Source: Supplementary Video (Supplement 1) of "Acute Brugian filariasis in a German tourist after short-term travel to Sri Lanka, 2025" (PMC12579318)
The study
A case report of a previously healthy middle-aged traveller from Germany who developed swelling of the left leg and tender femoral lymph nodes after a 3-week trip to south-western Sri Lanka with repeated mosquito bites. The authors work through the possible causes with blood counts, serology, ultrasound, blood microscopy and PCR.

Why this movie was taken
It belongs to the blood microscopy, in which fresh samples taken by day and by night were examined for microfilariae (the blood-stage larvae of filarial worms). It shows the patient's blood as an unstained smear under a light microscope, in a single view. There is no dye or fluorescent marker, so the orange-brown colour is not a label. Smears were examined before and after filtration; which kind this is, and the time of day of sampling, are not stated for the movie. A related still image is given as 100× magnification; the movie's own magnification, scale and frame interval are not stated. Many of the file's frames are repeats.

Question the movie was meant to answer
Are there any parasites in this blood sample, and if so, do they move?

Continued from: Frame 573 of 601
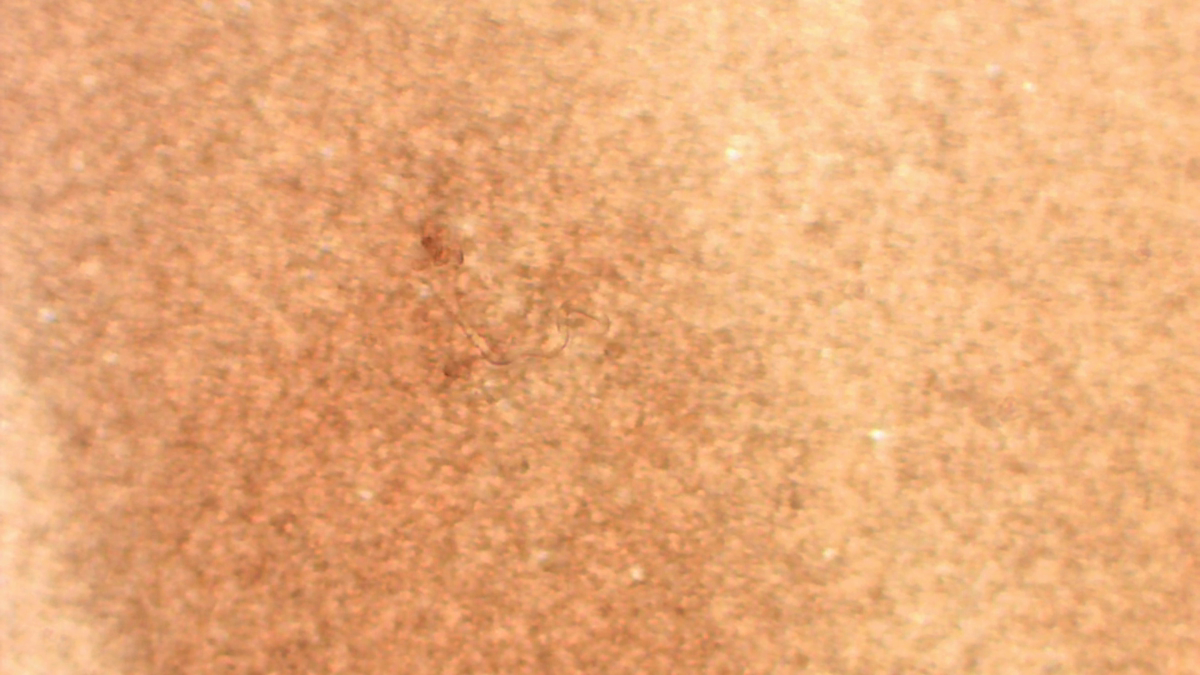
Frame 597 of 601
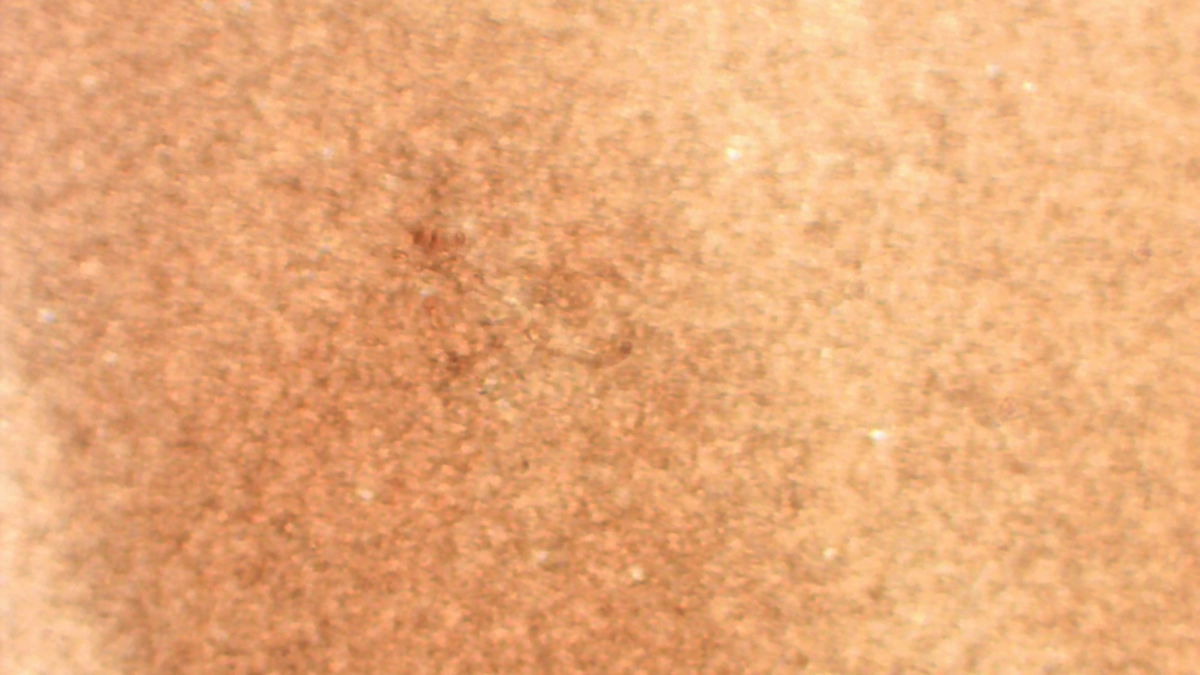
The microfilaria is still thrashing vigorously as the movie nears its end, moving its sharpest bend along or re-forming it. The S gives way to a deep bow near the upper red-cell knot, a sharp turn at the lower clump and a hooked far end. The near part then straightens down to the clump while the turn stays there. Finally the midbody lifts away and the far half stretches sideways with an upturned tip, before most of the larva fades, probably out of focus. Local contraction and release of longitudinal muscle probably drive each change.

Two edges run along the straightened far half, as a body's margins or a close fold would; they do not demonstrate a sheath. The turning body spreads the lower clump, which stays behind when it lifts, again favouring pushing over firm sticking. The upper gap shrinks and dims but can still be made out, so cells have at most partly refilled it.

Distant cells stay still: the sample holds a live, actively moving larva without clear travel, its species unresolved here.

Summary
A microfilaria moves by bending: longitudinal muscle contracts against a pressurised body cavity and flexible cuticle, as known from other nematodes. Here one slender larva, about 30 times as long as the rounded blood cells beside it are wide, thrashes among the patient's red cells. It is curved at frame 1, has bent actively by frame 39, and unfolds to nearly full length by frame 63. After shallow strokes around frame 135, its lower half does most of the bending (frames 189–261). The upper half then hooks and coils (frames 285–321), and much of the visible body winds into a near-concentric coil before unwinding (frames 373–411). It straightens with small tip curls (frames 429–453), then gathers, unfolds and makes S-shaped bends until the end (frames 465–597). Nearby red cells clump and scatter and pale gaps open, some lasting through many strokes, while distant cells stay still. Its posture changes, if sometimes only slightly, between successive distinct images, so the repeated frames are not rests; it changes least when extended or coiled. Muscle activity is inferred from posture. Missing stretches were probably folded, hidden or out of focus. Without a frame interval, real times and beat rate are unknown.

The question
Yes: this blood contains at least one parasite, most likely a microfilaria, and it moves by itself. The movie answers clearly on motility. The thread changes from several bends (frame 1) to a long body with a lower hook (frame 189), an upper coil (frame 321), a straight oblique line (frame 453) and a curved far half (frame 597), while distant cells and bright specks shift by less than a red-cell width. Flow or a drifting fibre would not explain this. Identification is only partial: sheath and tail nuclei are unresolved, so the movie cannot name the species. Nor does one view give the number of larvae per millilitre or any day–night rhythm.

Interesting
1. The larva's two halves often bend separately: the lower half dominates at first, the upper half from about frame 285, and the far, probably lower, half again near the end. This could reflect regional neuromuscular control, or one end being held by cells. I am confident of the uneven bending, not its cause. Faster imaging of larvae in clear plasma, with curvature tracked along the body, could separate these.

2. The larva thrashes vigorously without clear net travel: the centre of its movement ends only about one-fifth of a body length from where it began. Crowded cells, smear confinement or attachment could hold it. Normal behaviour is also possible: on agarose, Brugia malayi microfilariae with curvier bodies and more small bends moved less far (PMC11161659). I am fairly sure of the limited travel. Tracking many larvae in chambers of different depth and cell density would test this.

3. Red-cell knots form and disperse beside pale gaps. One gap opens by about frame 63 and is repeatedly covered and widened until it shrinks after about frame 340; another outlasts many postures after frame 453. Such persistence favours cleared plasma, while the brief, intense brightness over or beside the body is probably partly refraction. Sweeping and loose cell contact seem likelier than firm sticking, with moderate confidence. Washed red cells, with and without plasma, plus focal series and inert beads, could distinguish adhesion, stirring and optics.

